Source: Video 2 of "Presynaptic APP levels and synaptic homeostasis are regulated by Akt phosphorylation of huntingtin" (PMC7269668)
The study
The authors grow mouse embryonic cortical neurons in three-compartment microfluidic chips (presynaptic, synaptic, postsynaptic) that rebuild a corticocortical network. They film transport of amyloid precursor protein (APP) in axons and dendrites and test what huntingtin phosphorylation does in it.

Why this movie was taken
It is part of the basic description of APP transport, here in dendrites. Postsynaptic neurons were transfected with MAP2-GFP to mark dendrites and transduced with APP-mCherry lentivirus at day 8 in vitro; filming was at day 13, in the short (75 µm) microchannels. No mutation or drug treatment is mentioned for this movie. Left panel: MAP2-GFP, bright on dark (it looks alike in the first and last frames, so may be a still). Right panel: APP-mCherry, apparently contrast-inverted, so signal is dark on light. Soma side is at the top, dendrite endings at the bottom; downward is outward. Spinning-disk confocal, 5 Hz, 60 s, printed clock. Scale bar 20 µm.

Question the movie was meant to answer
Do APP-carrying vesicles move within dendrites, and if so in which directions and how fast?

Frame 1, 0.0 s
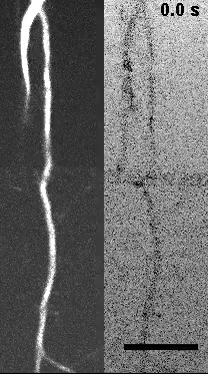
A cortical neuron sends dendrites outward through a microchannel, and the movie asks whether vesicles carrying APP travel along them. APP is a transmembrane protein made in the soma, sorted through the Golgi and shipped in vesicles pulled along microtubules by kinesins and dynein, with huntingtin acting as a scaffold between cargo and motors. In axons, microtubules point uniformly plus-end outward. In dendrites of cultured rat hippocampal neurons about half are oriented minus-end out (PMC5746200), so one motor type could in principle carry cargo either way, and direction alone will not identify the motor.

MAP2-GFP marks two dendritic branches diverging near the soma side: a thick one that tapers and fades, perhaps leaving the focal plane, and a long one that runs roughly 100 µm and forks near its distal end. APP-mCherry follows the same paths, faint and grainy, with denser accumulations in or at the edge of the thick branch. Another lies 2 to 3 µm beside the bend of the long dendrite, so it may belong to a different process. These could be vesicle clusters, endosomal or secretory compartments, or single bright carriers, because a vesicle smaller than the resolution limit still appears as a blurred spot. Weak APP signal beside and beyond the fading branch could lie in a thinner process. The crosswise band at the bend is probably a channel edge, which complicates reading APP there. APP is therefore present along the dendrite, but one frame cannot separate moving carriers from parked ones.

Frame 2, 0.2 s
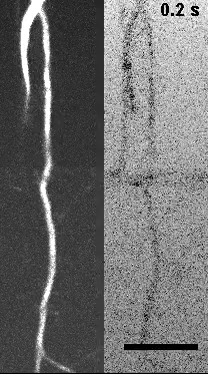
No APP carrier can be seen moving over this 0.2 s, which is what the biology predicts. Motor-driven vesicles in neurons typically travel at about 0.5 to 3 µm/s, so one would advance only about 0.1 to 0.6 µm between these frames, at or near the resolution limit and easily lost in the grain.

The densest APP-mCherry accumulations in the thick branch keep their places, which fits larger or paused compartments, though slow carriers would look just as still over so short a time. Along the long dendrite, faint specks differ between frames, including one beside the distal shaft that is no longer evident. This is within detector noise and does not show vesicles leaving. The APP track itself persists along the MAP2-marked shaft, supporting real APP in this dendrite. Direction and speed will need carriers followed over several seconds.

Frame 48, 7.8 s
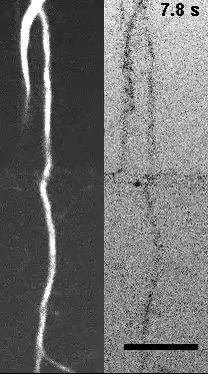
Two APP carriers in the long dendrite are already travelling toward the soma, while the brightest APP stays parked. In the proximal stretch, a compact APP-mCherry carrier advances about 7 µm inward by 7.8 s. It runs at up to about 1.9 µm/s until about 4 s, then slows almost to a stop, as cargo does when motors detach or oppose each other. A second carrier sits in the distal shaft, about 35 µm beyond the bend, until about 2.6 s. It then sets off inward and covers about 5 µm by 7.8 s, roughly 1 µm/s. Another probably arrives from nearer the fork and stops close to the vacated place from about 4.6 to 7.4 s. Dynein on plus-end-out microtubules or a kinesin on minus-end-out ones could drive all of this, and the movie does not report which.

At these speeds a carrier crosses several micrometres, yet both thick-branch accumulations and the one beside the bend barely shift. They are better explained as docked or paused compartments, perhaps endosomes or tethered carriers, than as slow traffic. Fixed APP spots also sit in the proximal long dendrite, so parked and moving cargo share the same shaft.

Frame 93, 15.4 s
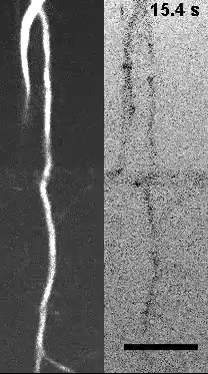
An APP carrier reaches a fixed APP spot in the proximal long dendrite and stops there. It is the same carrier that ran inward earlier: from 7.8 s it creeps about 3 µm toward the soma at roughly 0.4 µm/s, meets the spot at about 14 s and brightens it until 15.4 s. The spot was present before the carrier came, so this may be a docking or slow zone on the microtubules, though one meeting cannot show that.

The carrier from the distal shaft keeps going. It covers about 9 µm inward between 7.8 and 15.4 s, about 1.2 µm/s with brief slowing, so dendritic APP can be hauled over tens of micrometres rather than only jiggled in place. Behind it, a faster carrier sets off near 12.8 s and runs inward at about 5 µm/s. Published APP speeds in neurons reach 2 to 10 µm/s (PMC5406469), so this is plausible for a small, well-driven vesicle.

The thick-branch accumulations and the one beside the bend hold their places, while carriers pass along the neighbouring shaft.

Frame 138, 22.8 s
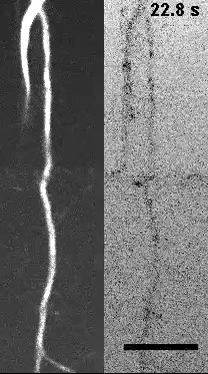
Two APP carriers now run toward the soma along the mid-shaft of the long dendrite. The fast one catches up with the leader at about 16.5 s. Two carriers then emerge, and which is which cannot be told. One runs on, and the leading position has advanced about 11 µm by 22.8 s, averaging 1.5 µm/s. The other stays within about 1 µm from 17 to 20 s, then resumes inward and trails by about 4 µm at 22.8 s. A pause followed by renewed movement in the same direction suggests that its motors stayed attached or quickly rebound.

The proximal carrier that stopped at the fixed spot is no longer distinct after about 16 s, while the spot remains. Farther out on that stretch, an APP grain sits still until about 19 s, then probably moves 3 to 4 µm outward by 22 s. Nearer the soma, another carrier appears at about 20.6 s and moves inward about 1 µm by 22.8 s.

In the thick branch, the lower accumulation slides about 2 µm outward over the interval, perhaps pulled by weak or opposed motors. The upper one and the one beside the bend stay in place, supporting a parked pool.

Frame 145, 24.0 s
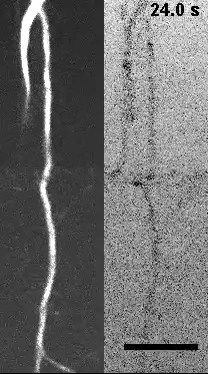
Three APP carriers in the long dendrite are all travelling toward the soma. The two on the mid-shaft each move about 2.5 µm inward in 1.2 s, close to 2 µm/s, and stay about 4 to 5 µm apart. Because they keep their spacing, the shifting signal is continuous transport, not vesicles brightening in turn.

Nearer the soma, the carrier that appeared at about 20.6 s moves roughly 1.5 µm inward and closes on a fixed APP spot by 24.0 s. It is moving at about 1 to 1.5 µm/s, an ordinary speed for kinesin or dynein. The spot ahead of it has been there since the start, so the compact signal at this moment is partly the carrier and partly parked APP.

Beyond the bend, APP also lies in a thin, nearly continuous line, probably many faint carriers or a membrane pool, against which only the brighter carriers stand out. The upper thick-branch accumulation and the one beside the bend hold position, so the parked pool outlasts the traffic around it.

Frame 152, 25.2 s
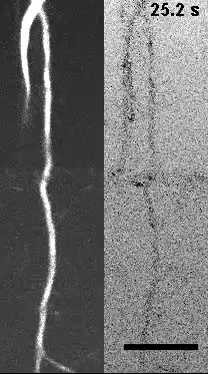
A carrier running toward the soma meets a parked APP spot in the proximal long dendrite, and for a moment the two cannot be told apart. The combined signal stays within about 0.5 µm from 24.0 to 25.2 s because the fixed spot dominates it. A fixed spot has been at this place since the movie began, so the stillness does not show that the carrier has stopped.

Just beyond the bend, the leading inward carrier slows to well under 1 µm/s, perhaps because it meets a crowded stretch or its motors are losing their grip. The trailing one keeps moving at about 1 µm/s and narrows the gap. APP is therefore denser on the soma side and sparser at mid-shaft, which here reflects real inward displacement.

The upper thick-branch accumulation and the one beside the bend hold position. The lower thick-branch one now lies about 3 µm farther out than at the start, so it is slowly mobile rather than anchored.

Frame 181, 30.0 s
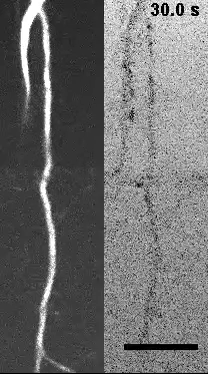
Carriers continue to deliver APP toward the soma, and one passes a parked spot without stopping. The proximal carrier that met the fixed spot emerges on its soma side by about 26 s and is roughly 4.5 µm beyond it by 30.0 s, at about 1 µm/s with slowing. The two signals now seen near the soma are therefore a moving carrier and the parked APP it left behind.

Just beyond the bend, the leading inward carrier lingers from about 25 to 28 s and the trailing one reaches it. Both then advance by 30.0 s, one about 3 µm inward over the whole interval and the other about 5 µm. Catching up at a slow stretch suggests a local obstacle or fewer usable tracks, though this is a guess. On the shaft between the soma and the bend, a further carrier runs inward about 8 µm between 26.8 and 30.0 s, close to 3 µm/s.

In the thick branch, the lower accumulation is recentred 1 to 2 µm toward the soma at about 26.4 s, as a short motor tug or a reshuffled cluster would produce. The one beside the bend stays fixed, so this is not whole-field drift.

A faint APP line beside the fading MAP2 branch continues past it and curves away, favouring a thin process there.

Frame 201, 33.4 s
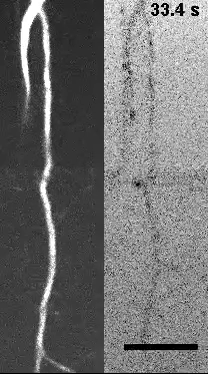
The inward APP carriers slow as they near the bend, while a new carrier starts outward from the soma side. Of the two beyond the bend, the leader gains about 2 µm and is nearly stopped by 33.4 s, within 1 to 2 µm of the bend. The follower halts about 5 µm beyond the bend from about 31 s. Both have stalled as they enter or approach the same stretch, so crowding, the curve itself or a gap in microtubules could hinder them. The channel-edge band crosses here and would also hide faint carriers.

Near the soma, the carrier that passed the parked spot drifts farther inward until about 33 s, then leaves the traceable stretch. The parked spot, about 4 to 4.5 µm farther out, remains. From about 32 s another APP grain moves outward by 1 to 2 µm from the same soma-side stretch. It could be a different cargo or the same one reversing, because the two signals overlap.

In the thick branch, the upper accumulation holds and the lower one stays within about 1 µm. The one beside the bend remains fixed, consistent with anchored compartments.

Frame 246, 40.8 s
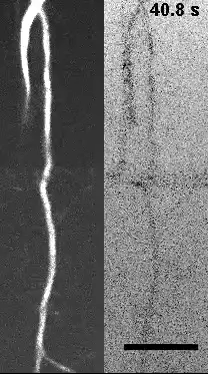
APP moves outward slowly near the soma, and a parked grain in the neighbouring thin process breaks loose. In the proximal long dendrite, one carrier advances outward about 4 µm between 33.4 and 40.8 s, averaging 0.5 to 0.6 µm/s, and merges with the fixed spot on its way. The compact signal at 34.6 to 39.6 s is therefore parked APP joined by passing cargo, not one carrier making a long stop.

In the thin process beside the thick branch, an APP grain held at its outer bend fades from about 36 s. A carrier leaves that place at about 38.6 s and moves toward the soma side at roughly 1 µm/s. This looks like a docked carrier being released onto a microtubule. The process has little or no MAP2 signal, so it may be an axon, and its own soma could lie elsewhere.

Beyond the bend, the inward carriers have come nearly to rest. In the thick branch, the lower accumulation becomes less compact from about 38 s, but its total APP changes little, so it spreads rather than empties. APP in the gap between the two accumulations is steady, giving no sign of exchange. The accumulation beside the bend keeps its place and contrast.

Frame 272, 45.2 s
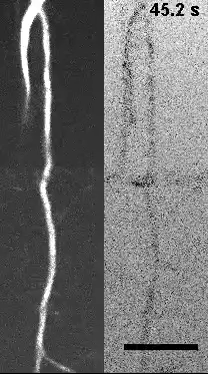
A carrier leaves the parked spot near the soma and heads outward along the long dendrite. It had merged with the fixed spot, separates from it by about 42 s and is about 3.5 µm farther out by 45.2 s, near 0.8 µm/s. A second grain remains just outside the spot. The spot itself stays, so the sharpened signal from 41.6 s is parked APP with cargo departing from beside it. A kinesin on plus-end-out microtubules is an obvious driver, but dynein on minus-end-out ones would give the same motion.

In the thin process beside the thick branch, the released carrier continues toward the soma side, covering about 3 µm at 0.7 to 0.8 µm/s. The two cargoes move in opposite directions in neighbouring processes, so neither is field drift.

In the distal shaft no moving carrier can be followed. The upper thick-branch accumulation and the one beside the bend keep their positions. The lower one is about half as distinct as at 36 s and lies 1 to 2 µm farther out, so it is being remodelled. A brief widening of the bend accumulation at 45.2 s is within noise.

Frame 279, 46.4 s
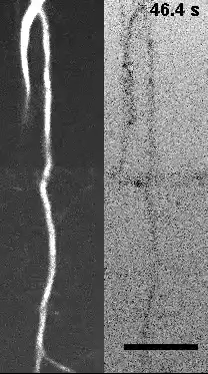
A fast APP carrier probably starts outward beyond the bend, while a slower one keeps moving out near the soma. The APP patch about 10 to 12 µm beyond the bend at 46.0 s falls on a track that begins at about 45.8 s and reaches about 13 µm by 46.4 s. Its speed is roughly 4 to 5 µm/s, so it moves nearly 1 µm in every 0.2 s and seems to appear and dissolve when single frames are compared. The signal is weak, so I hold this less firmly than the slower runs.

Nearer the soma, the outward carrier in the long dendrite advances another 1 µm, close to 1 µm/s, and is now clear of the parked spot. The dendrite therefore carries outward APP at two quite different speeds, perhaps because different motors or cargo sizes are involved.

The accumulation beside the bend and the upper one in the thick branch remain at their sites, as does the parked APP near the soma. Such stability fits compartments that are tethered or lack active motors. The lower thick-branch accumulation is weaker and farther out than at the start.

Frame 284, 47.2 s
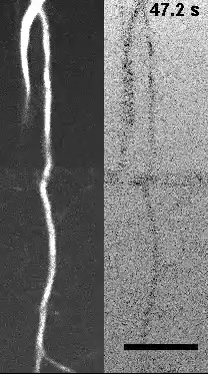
The fast APP carrier beyond the bend continues outward, so the short-lived grains there are better read as steps of one run than as noise. At 46.6 s APP lies about 14 µm beyond the bend, and by 47.2 s the same track has reached about 17 µm, at 4 to 5 µm/s. Each frame catches it somewhere new, and it competes with grain of similar contrast, so it remains a probable run rather than a certain one. Neuronal APP carriers have been timed at 2 to 10 µm/s in other work (PMC5406469), so the speed itself is not surprising.

Near the soma, the slower outward carrier advances about 1 µm to lie some 6 µm beyond the parked spot. A second grain sits only 1 to 2 µm outside the spot and stretches its signal outward. The spot itself persists.

The thick-branch accumulations and the one beside the bend look less distinct at 47.2 s. Simultaneous loosening at separate sites points to focus or noise rather than coordinated vesicle release.

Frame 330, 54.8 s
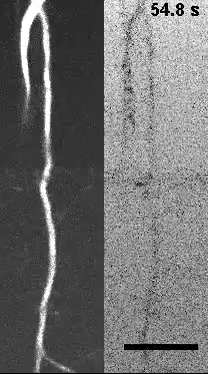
A carrier is hauling APP outward through the proximal long dendrite. It advances about 7 µm between 47.2 and 54.8 s, near 1 µm/s, and passes the outer of the two fixed spots at about 50 s without stopping. The parked APP nearer the soma does not break up: its spot persists at nearly constant contrast, and what leaves is a small second grain that creeps about 2 µm outward and is lost after about 51.6 s. Traffic can therefore slip past docked compartments on the same shaft, as expected if they occupy different microtubules or a side position.

Beyond the bend, the fast outward carrier can be traced to about 21 µm past the bend at 48.2 s, and weaker signal on the same line reaches the distal shaft by about 51 s.

In the thick branch, a grain probably runs about 4 µm toward the soma from 47.4 to 50.4 s and then parks between the two accumulations. In the thin process alongside, the released carrier keeps moving toward the soma side at about 0.8 µm/s. Opposite movements thus occur side by side, while the upper accumulation and the one beside the bend hold.

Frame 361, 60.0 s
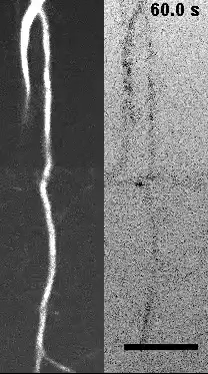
An APP carrier runs steadily outward through the proximal long dendrite, about 6 µm from 54.8 to 60.0 s at about 1.2 µm/s. It can be followed without a break, including near 57.4 s, so this is one cargo and not vesicles becoming visible in turn. A kinesin could drive it, or dynein on a minus-end-out microtubule. In the thin process beside the thick branch, the other carrier ends the minute still moving toward the soma side at about 0.9 µm/s.

In the distal shaft, the elongated APP streak at 60.0 s may be cargo entering from nearer the fork. Signal shifts inward there by some 6 to 7 µm from 56 s, but too faintly to be sure.

The upper thick-branch accumulation and the one beside the bend end the minute at their original sites, supporting a stably docked pool. Their slow dimming matches that of the whole shaft, as bleaching would produce, so it does not show APP leaving. The lower thick-branch accumulation is looser and lies 2 to 3 µm outside its starting place.

APP is therefore both parked and moving in this dendrite. Followed carriers travel in both directions at about 1 µm/s on average, with more going inward than outward in this single minute.

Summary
Cortical neurons ship APP in vesicles pulled along microtubules by kinesins and dynein. Mammalian dendrites have mixed microtubule polarity, so either motor type could carry cargo in either direction. In this MAP2-marked dendrite, APP-mCherry forms a parked pool and a moving one. The upper accumulation in the thick branch, the one beside the bend and two fixed spots in the proximal long dendrite keep their places from 0.0 to 60.0 s, as docked compartments would. The lower thick-branch accumulation is slower to settle: it slides about 3 µm outward by 25 s, is recentred slightly inward, then loosens.

Carriers travel along the long dendrite in both directions. Inward, one moves about 10 µm in the proximal part (0 to 15 s) and stops at a fixed spot. Another crosses about 34 µm from the distal shaft to the bend (about 3 to 34 s), joined at 16.5 s by a faster one. A fourth passes the soma-side fixed spot (20.6 to 33 s), and a brief run covers 8 µm from 26.8 to 30.0 s. Outward, one carrier leaves the soma side at about 32 s and covers about 25 µm by 60.0 s, and a weaker, fast one runs beyond the bend from 45.8 s. Carriers pause, resume, catch up with each other and slip past parked APP.

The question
The movie answers it for this dendrite. APP carriers do move, and in both directions. Followed from frame to frame, most average 0.7 to 1.1 µm/s including pauses, with faster stretches of 1.5 to 2 µm/s. Two runs are much quicker, at about 5 µm/s: one inward (12.8 to 16.4 s), which is clear, and one outward (45.8 to 51.2 s), which is probable. In cortical dendrites, BDNF vesicles had a median speed of 0.5 µm/s and about half were stationary (PMC4523857), while APP in neurons has been timed at 2 to 10 µm/s (PMC5406469), so the range is plausible. Inward carriers outnumber outward ones here, about five to two, but so few carriers in one dendrite cannot set a general balance. The movie does not report which motor pulls each one.

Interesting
1. Two inward carriers meet at mid-shaft (16.5 s), separate, then both slow and stall within about 5 µm of the bend (28 to 36 s). The curve, crowding or a gap in usable microtubules could hinder them. I am confident of the slowing and not of its cause, and the channel-edge band hides faint APP there. Imaging microtubules with EB3 comets for polarity, alongside APP, would test this.

2. A thin process with little or no MAP2 runs beside the thick branch and on past it. A grain parked at its outer bend fades from about 36 s, and a carrier leaves that place at about 38.6 s and moves some 16 to 17 µm toward the soma side by 60.0 s (about 0.8 µm/s). This looks like release of a docked carrier, perhaps in an axon. I am confident of the run and less sure of the process's identity. Tau or ankyrin-G staining, with z-stacks, would settle that.

3. The upper thick-branch accumulation and the one beside the bend persist for the whole minute, and their dimming of about a quarter matches the shaft, as bleaching would give. They may be endosomes, secretory compartments or tethered clusters, and the one beside the bend may belong to another process. I am confident of their persistence, not their identity. Co-imaging Rab5, Rab11, LAMP1 or Golgi-outpost markers, with photobleaching recovery, would test identity and exchange.

